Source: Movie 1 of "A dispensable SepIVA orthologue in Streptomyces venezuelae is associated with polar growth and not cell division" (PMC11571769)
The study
The authors delete the gene sepIVA, which encodes a coiled-coil protein related to DivIVA, in the filamentous bacterium Streptomyces venezuelae. They test whether the protein has a part in growth, cell division or sporulation, because its mycobacterial counterpart has been reported to be a septation factor.

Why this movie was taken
It is the control with sepIVA intact (strain LUV052), to be compared with a matching movie of the deletion mutant. The frames carry no strain label, so the identification rests on file order; the mutant movie has the same design. The bacteria make the cell division protein FtsZ fused to the fluorescent protein YPet (shown green), overlaid on phase contrast (grey). They grow in a CellASIC ONIX2 microfluidic system; after the first 4-6 h of vegetative growth, spent medium is pumped in to induce sporulation. Single panel, 10 min between frames as stated, no printed clock. The file contains repeated frames, so total time is uncertain. Scale bar 5 µm.

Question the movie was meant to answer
Where does FtsZ-YPet appear in the hyphae, and does its pattern change over time as they grow and are induced to sporulate?

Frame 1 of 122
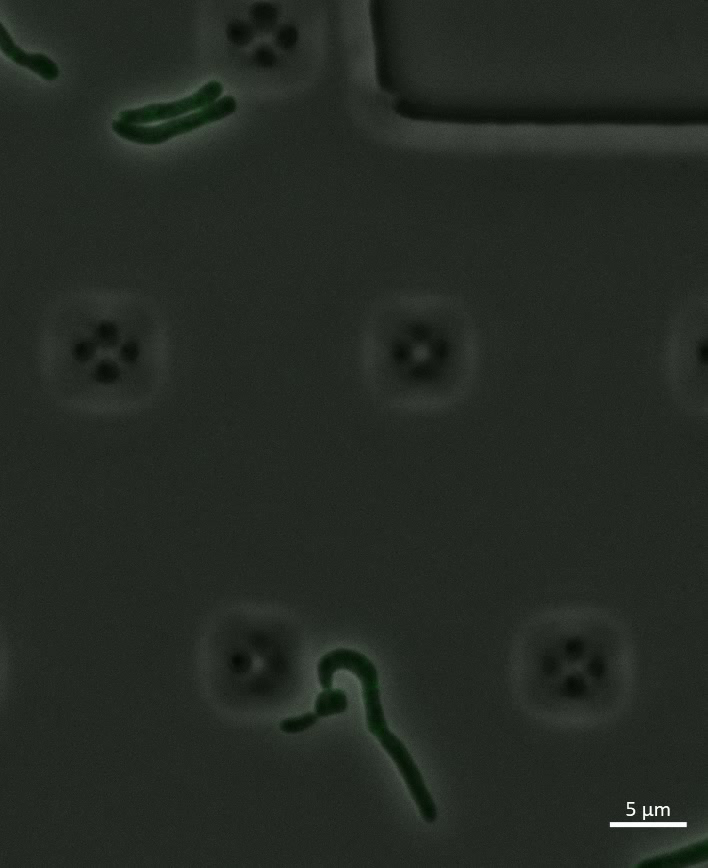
Streptomyces venezuelae grows as a branching filament that extends only at its tips, where DivIVA organises new wall synthesis, so it can elongate without dividing. The tubulin homologue FtsZ polymerises under the membrane and directs septum formation in two modes. In other work on this genus, vegetative hyphae form occasional single Z-rings that make cross-walls without separating the cells, whereas sporulating hyphae raise FtsZ levels and assemble ladders of regularly spaced rings that cut the filament into spores. FtsZ-YPet reports both the amount and the assembly of the protein, and this control, presumably with sepIVA intact, sets the pattern against which the deletion mutant can be judged once spent medium triggers sporulation.

For now the bacteria are young, sparse germlings early in vegetative growth. The lower one has a rounded body, probably the original spore, with a short tube on one side and a much longer, hooked tube on the other, about 15 µm along its curve. Two short filaments lie side by side near the chamber wall, perhaps joined at one end. FtsZ-YPet is weak and spread through the cytoplasm, with no clear ring or ladder, so most of it is probably unassembled and no septation is evident yet.

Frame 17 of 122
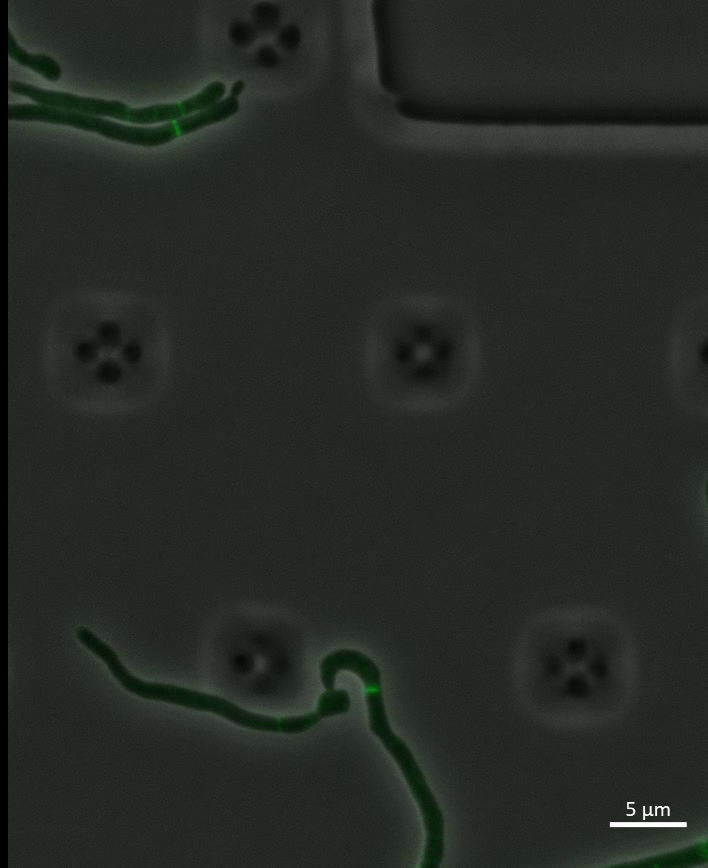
The germlings are in vegetative growth and have switched on the first of the two FtsZ modes: single, widely spaced Z-rings, each probably marking a possible cross-wall site. In the hooked hypha, FtsZ-YPet gathers early into one sharp band just beyond the bend and stays there. Each of the paired filaments forms a ring too. The lower filament's ring strengthens almost in place. The upper filament's ring, which appeared first, slides about 1 µm along the hypha and then fades, while a fainter band starts about 2.5 µm farther along, so FtsZ may be abandoning a site it had not yet fixed. Disassembly after a finished septum is the alternative. A weak band is also appearing near the base of the tube opposite the hook.

Meanwhile that tube has grown from about 2 to 17 µm. The hook's ring keeps its place on the older wall as the tips move away, which fits tip extension. The lower paired filament also puts out a narrow new tip at its formerly quiet end. No ladders or separating cells are visible. The paired filaments' growing ends have drawn apart, so they were probably not joined there.

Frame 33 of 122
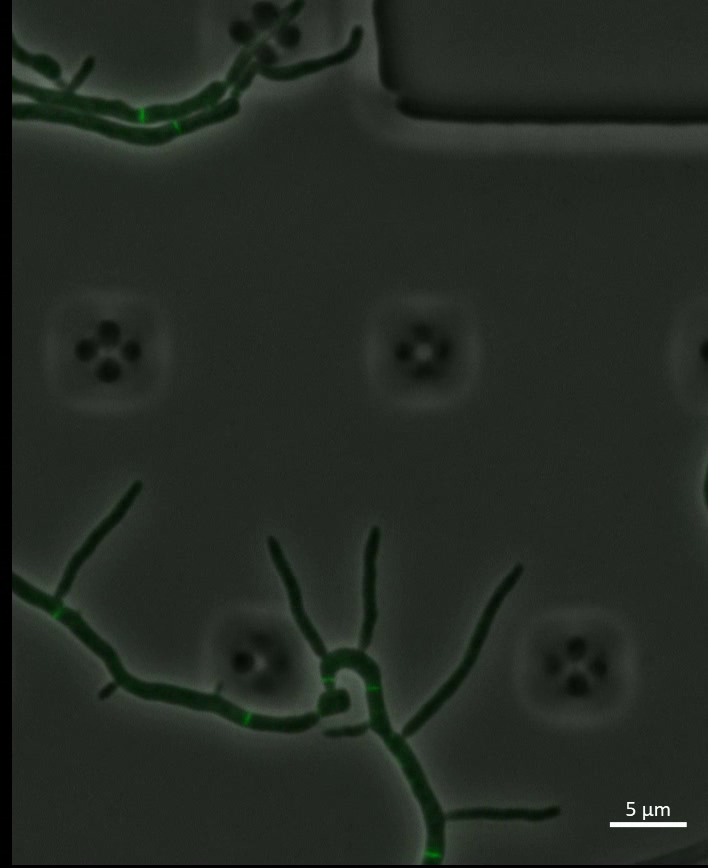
The hyphae have entered a burst of branching, founding new growing tips along older wall while still using FtsZ in its single-ring mode. In this genus, DivIVA foci that split from the tip cluster mark later branch sites [PMC3297577], and they probably do so here, though they are unlabelled. One lateral bud appears below the hook, then several within a few frames. The longest branch reaches about 13 µm, while a few buds remain stubs, so tips grow unequally. The branches are narrower than their parents and show no clear rings.

FtsZ rings stay few and scattered in the older hyphae. The ring in the tube opposite the hook shifted about 2 µm outward as it strengthened, then held. In the upper paired filament the faint second band becomes the strong, stable ring, about 2.5 µm from the site where the first ring vanished. Both cases suggest that FtsZ can rearrange or change site before a division position is fixed. New bands appear beside a branch base and at the neck of the presumed spore. No ladders suggest sporulation yet.

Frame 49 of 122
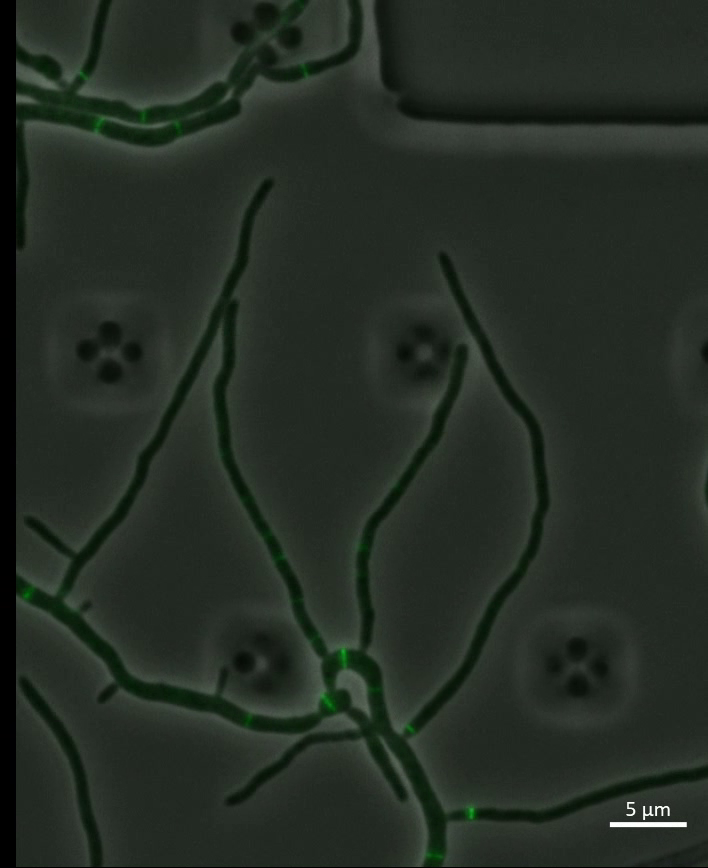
The colony is in sustained vegetative growth, and the young branches are now placing single Z-rings as their parents did, although tip extension far outpaces septation. The four long branches rising from the older hyphae have gained roughly 13 to 22 µm each, while one stub beside them has barely moved. Where one branch tip meets its neighbour it turns and keeps extending, probably deflected mechanically. One of these branches has started a side branch of its own.

FtsZ-YPet first forms a ring at the base of the longest branch. Others follow within the first few micrometres of some branches, with weaker bands farther along, but the newest tips stay ring-free, so FtsZ assembles in older compartments. The band beside the left branch base slid about 2 µm along its hypha, again suggesting that sites can move before they settle, while the hook gained a new ring at its crest and its earlier one faded. Rings are isolated, with no ladders, so sporulation has not visibly begun.

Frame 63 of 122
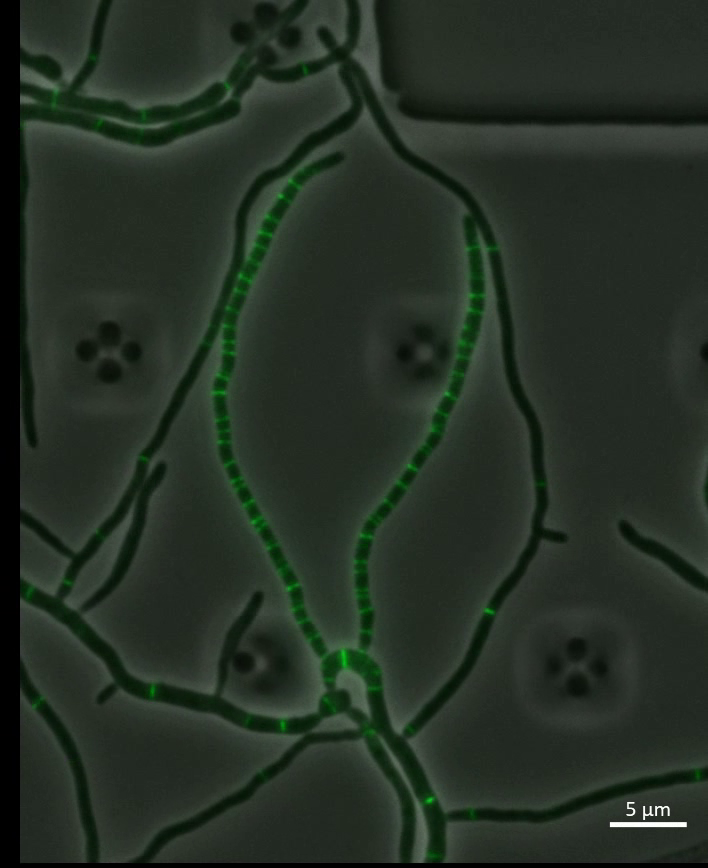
Two of the branches arising from the hook have switched to FtsZ's second mode and are becoming sporogenic, presumably in response to spent medium, whose arrival is not marked. Their FtsZ-YPet rises about fivefold while flanking branches stay near their former level, so this is a local increase in the protein. It appears first in the lower halves as diffuse signal with uneven bands that come, go and shift, so early FtsZ assemblies are not yet fixed. The bands multiply and spread tipward, their typical spacing falling from roughly 3 µm to about 1.2 µm. Only as the tips slow near the end do they settle into rungs that keep their positions. This fits other work in which FtsZ-YPet rises about 40 min before sporogenic hyphae stop growing and ladders form as growth stops [PMC4852455]. Regulators such as WhiA and WhiB promote this stage, and SsgB and SepF help position and anchor the rings. No constriction is evident yet.

The choice is local: flanking branches in the same medium keep extending with isolated rings, and one starts a side branch. Cross-walls may let neighbouring compartments decide separately. Some long-idle stubs have now elongated, so they were delayed, not arrested.

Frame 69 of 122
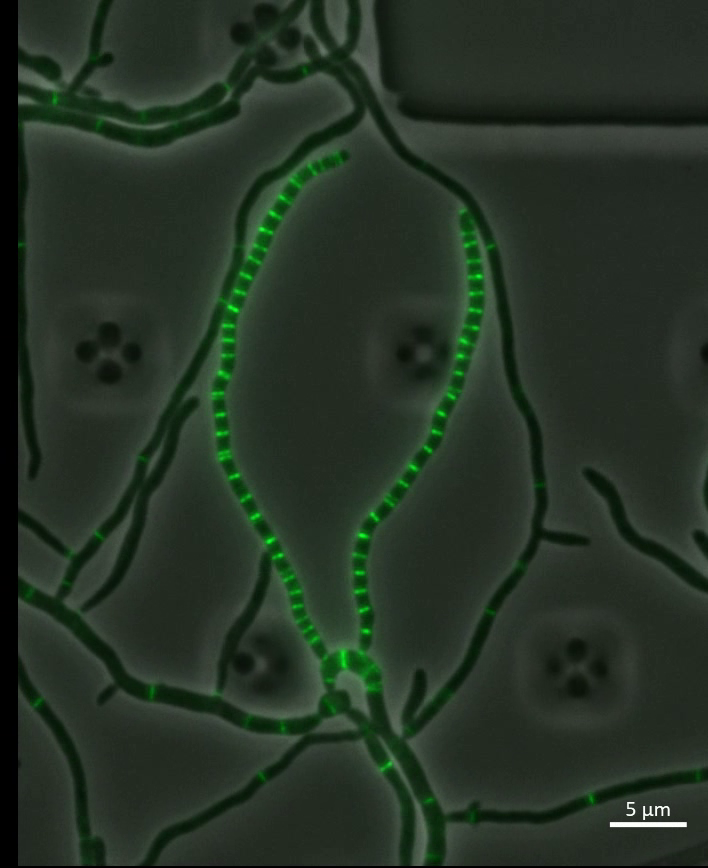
The two sporogenic branches have stopped elongating and are committing to division: FtsZ rungs now reach both apices, and neither tip advances appreciably. Uneven, closely placed bands resolve into sharper, mostly regular rungs about 1 to 1.3 µm apart, closer at one tip. The brightest, most compact rings come only at the end of the interval. FtsZ filaments have probably condensed into mature Z-rings; early constriction could also compact them, but the hyphal outlines show no clear indentation. In related work, the dynamins DynA and DynB stabilise rings at this stage. The hook supplying both branches also carries raised FtsZ-YPet and several bands, so the sporogenic state probably includes this parent segment.

Elsewhere growth continues. Several flanking tips advance about 3 to 5 µm, a new lateral branch emerges beside the hook, and single rings appear in older hyphae while others fade. Growth arrest thus accompanies the ladders, rather than affecting the whole colony.

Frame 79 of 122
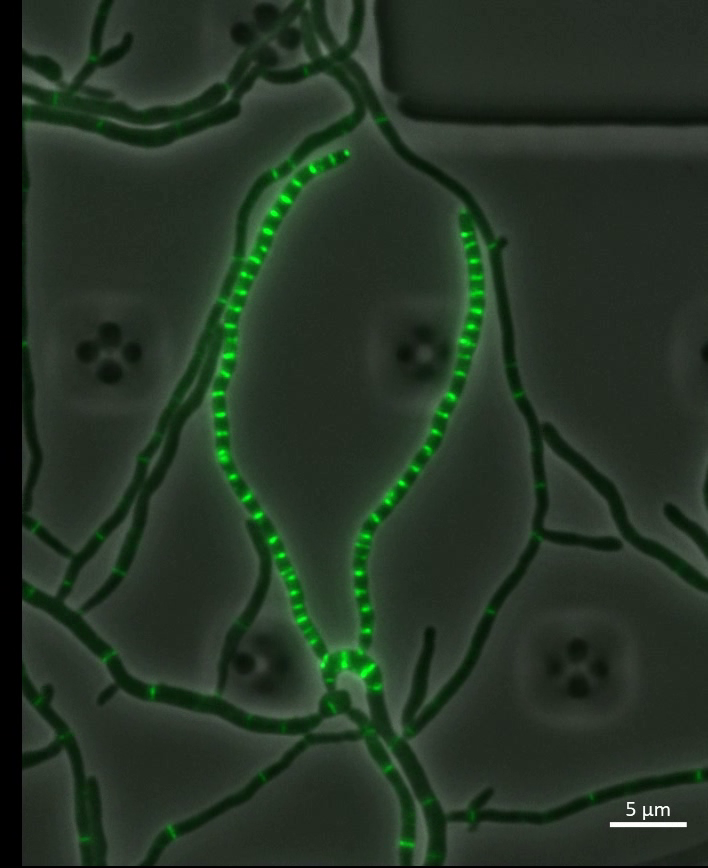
The two sporogenic branches have moved from placing Z-rings to maturing them, probably as septum synthesis begins. Both tips stay arrested and most rungs keep their positions while FtsZ-YPet gathers into thicker, brighter bands, many of them now compact spots that seem not to span the full width. Filaments are probably bundling, and some rings may already be closing with the ingrowing septum. I treated smooth outlines as a reason to doubt constriction, but *Streptomyces* septa grow inward as cross-walls before spores round up, so they do not exclude it. A closely spaced pair in one branch resolves into essentially one band, and its crowded apex gains a bright terminal focus, so local spacing is still being corrected. The hook's bands also strengthen.

Neighbouring hyphae remain vegetative: several tips advance about 2 to 4 µm, a new bud emerges beside an existing single ring, and isolated rings brighten or fade. The developmental switch is still confined to the hook and these two branches.

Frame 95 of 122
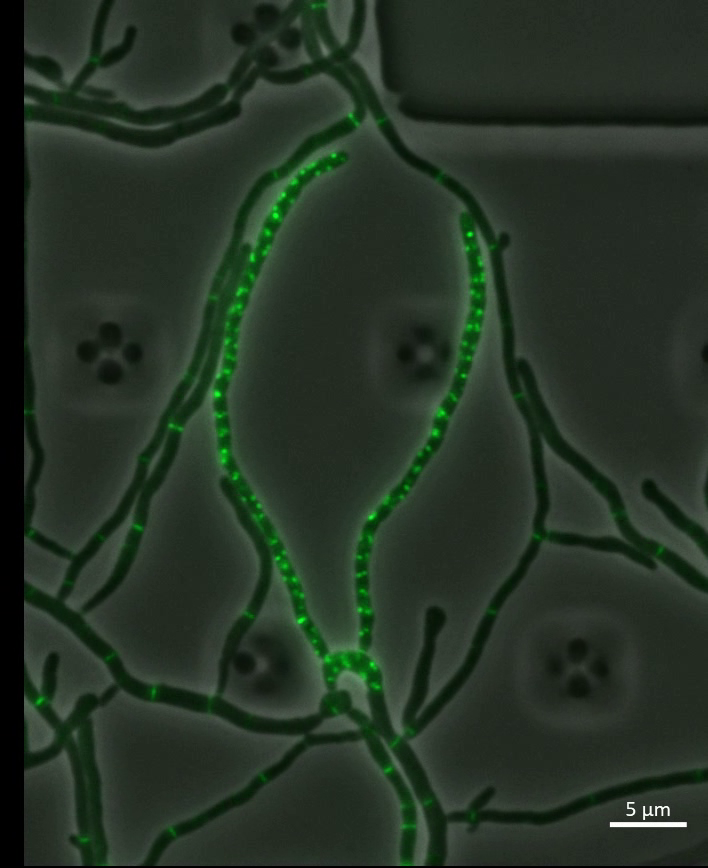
The two sporogenic branches are passing from ring maturation to ring closure and disassembly, so their sporulation septa are probably nearing completion. FtsZ-YPet rungs first shrink to compact spots near the hyphal midline, as expected if rings close with ingrowing septa, supporting my earlier suspicion. The spots then break into smaller foci, lying more toward the sides of the hypha. Most stay at or close to the former rungs and only a minority lie midway between, so the remnants are probably still tied to the septal sites. This starts in the upper left branch, while the middle of the right branch keeps single spots longer; the hook loses its bands similarly. Mean FtsZ-YPet has fallen by about 30%. Bleaching could dim the rings but would not redistribute the protein. Wild-type ladders elsewhere also disassemble, after roughly 1.5-2 h [PMC4852455, PMC8748795]. The outlines remain mostly smooth, without rounded spores, so completed septa are inferred; some rings could instead have fallen apart early.

The old paired filaments near the chamber wall also lose most of their diffuse FtsZ-YPet without having formed ladders. As the lower one turns paler, dark bands stand out where its single rings were, good evidence that those rings built cross-walls. Younger neighbours remain vegetative: several tips advance about 2 to 6 µm, a short branch beside the hook swells at its tip, and new isolated rings form.

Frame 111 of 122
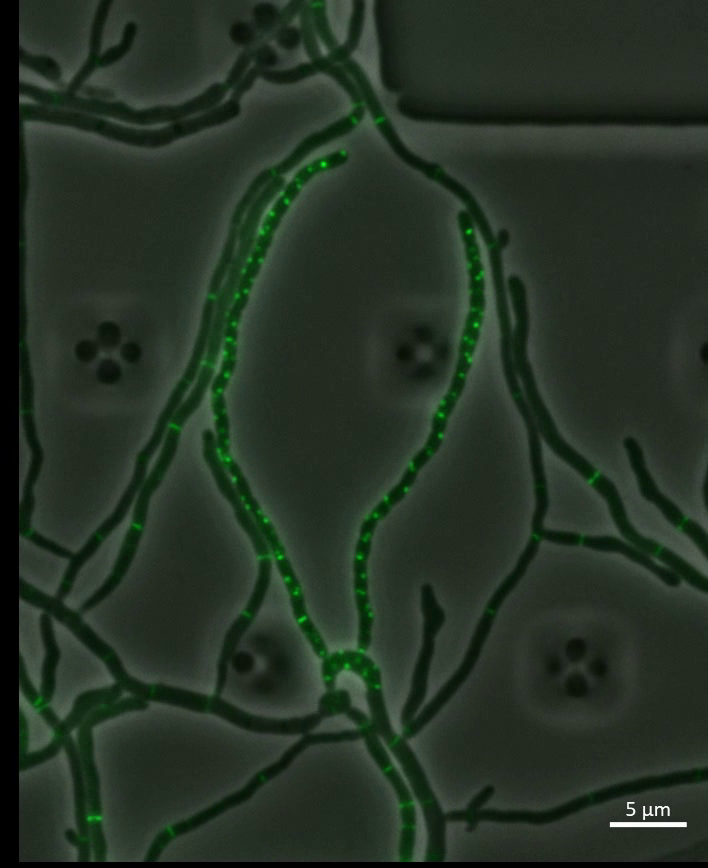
The sporogenic branches are now clearing FtsZ as well as disassembling it. In both, foci become smaller and generally dimmer and the haze between them fades, so mean FtsZ-YPet drops by a further 40% or so, while a few bright spots persist, including one near each apex. Most foci still sit close to the former rungs. Freed FtsZ should raise the haze, so net loss probably reflects proteolysis plus reduced synthesis. Bleaching may contribute, because the haze also weakens in a flanking hypha, although neighbours still assemble bright new rings. No ladder re-forms, which fits a single round of sporulation division. The outlines are becoming faintly scalloped, perhaps the first rounding of prespore compartments, which would support completed septa, but no spores have separated. In other work, MreB-directed spore-wall synthesis and chromosome condensation follow; neither is labelled here.

Age now separates the vegetative hyphae. The old lower paired filament stays pale, with dark cross-walls at its former ring sites and little FtsZ-YPet left, so these compartments are probably losing cytoplasm or dying. Elsewhere several tips gain about 3 to 5 µm, one running alongside the left sporogenic branch, and new single rings appear behind them. The swollen tip beside the hook sends out a narrower tip, so its polar growth machinery had stalled or reorganised rather than been lost.

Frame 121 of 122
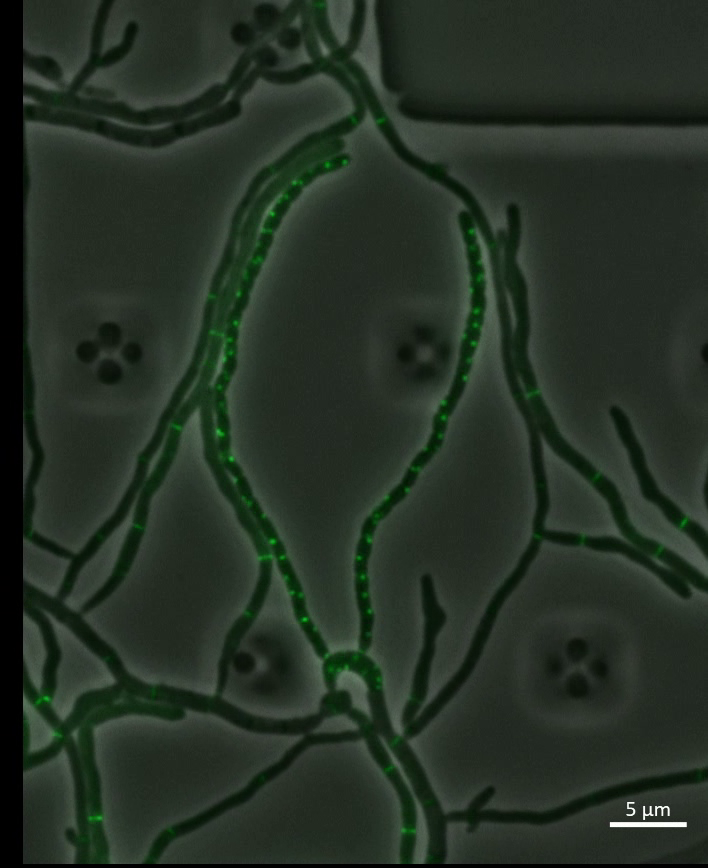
The sporogenic branches stay in the post-division phase, losing FtsZ without starting a second round. Their tips remain arrested, and the remaining FtsZ-YPet foci, roughly one per former rung, become smaller and dimmer against a darker cytoplasm, though several spots persist, including one near the left apex. Faint scalloping continues, with darker segments along the hyphae, consistent with prespores forming behind completed septa. No chain separates, so spore maturation lies beyond what is shown, and septum completion is still inferred.

The younger vegetative hyphae keep coupling tip growth to occasional division. One tip on each flank gains about 4 to 5 µm, alongside the left sporogenic branch and past the right one's apex, and both make isolated new rings well behind the front. On the left, a ring appears about 2 µm tipward as its neighbour fades, so vegetative sites are still reshuffled. The previously swollen tip barely extends. The old paired filaments remain the opposite case: nearly empty of FtsZ-YPet, the lower one pale between persistent dark cross-walls.

Near the end, the hook and its two branches are still the only clear sporogenic region, which suggests the response to spent medium depends on local hyphal state.

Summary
*Streptomyces venezuelae* grows as a branching filament by extending its tips, and it uses FtsZ in two ways: single rings that make cross-walls, and ladders that divide a hypha into prespores. The first image is held for four frames and each later one is shown twice, so the 122 frames hold only 60 distinct images. If 10 min separates these, the movie covers about 10 h, and the times below follow that reading. Germlings first held diffuse FtsZ-YPet. By frame 17 (about 1.2 h) they had isolated rings, and by frame 33 (2.5 h) lateral branches were founding new tips. By frame 63 (5 h) two branches from the hooked hypha had raised FtsZ-YPet about fivefold and turned shifting bands into ladders as their tips slowed. By frame 69 (5.5 h) the tips had stopped and rungs about 1–1.3 µm apart reached both apices. Rungs then brightened and compacted (frame 79, 6.3 h), broke into small foci (frame 95, 7.7 h) and dimmed (frames 111–121, 9–10 h) while outlines became faintly scalloped. Younger neighbours kept extending with single rings, whereas old paired filaments lost FtsZ-YPet and the lower one paled, exposing dark cross-walls where single rings had been. Completion of the sporulation septa is inferred, and no spores separated.

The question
FtsZ-YPet appears first as weak diffuse signal (frame 1), then as sparse rings in older hyphal segments, near some branch bases and later within branches, but not at the newest tips (frames 17–49). Some rings move or vanish before a site is fixed. In two branches and their parent hook it becomes brighter and forms closely spaced bands, regular ladders in the branches (frames 63–69), which turn into compact spots, then foci mostly at the former rungs, and fading signal (frames 79–121). So its pattern does change, clearly but locally. The movie answers the location and sequence well. It answers the link to induction only partly: spent-medium arrival is unmarked and most hyphae stay vegetative. It cannot by itself show whether SepIVA matters. Its identity as control rests on file order, which is weak evidence: the paper's second movie file shows bright tips without rings, so the files do not follow the caption order. The third file shows FtsZ-YPet going through a similar local sequence.

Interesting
1. Two branches and the hook sporulate while neighbours in the same chamber keep growing, and local ladders also form in the other FtsZ-YPet movie. Cross-walls may isolate compartments that differ in age or regulator level. The difference is clear; the cause is a guess. Imaging a WhiA- or WhiB-dependent reporter with a membrane dye, across many colonies, would test it.

2. After the ladders, FtsZ-YPet forms small foci, most of them close to the former rungs and away from the midline, that persist as the haze fades. They could be FtsZ left at the edges of finished septa, inactive clusters or a tag artefact. I am confident of the foci and their positions, not of their nature. Single-molecule tracking, photobleaching recovery, a different tag and a fluorescent cell-wall label could separate these and show whether septa had closed first.

3. In the old paired filaments, dark bands appear where stable single rings stood, while the first ring in the upper filament slid, vanished and left no clear band. Stable rings may commit to cross-walls whereas mobile ones are abandoned. The matching positions are clear, but few rings were followed. Imaging FtsZ with a cell-wall or membrane dye across many rings would test it.

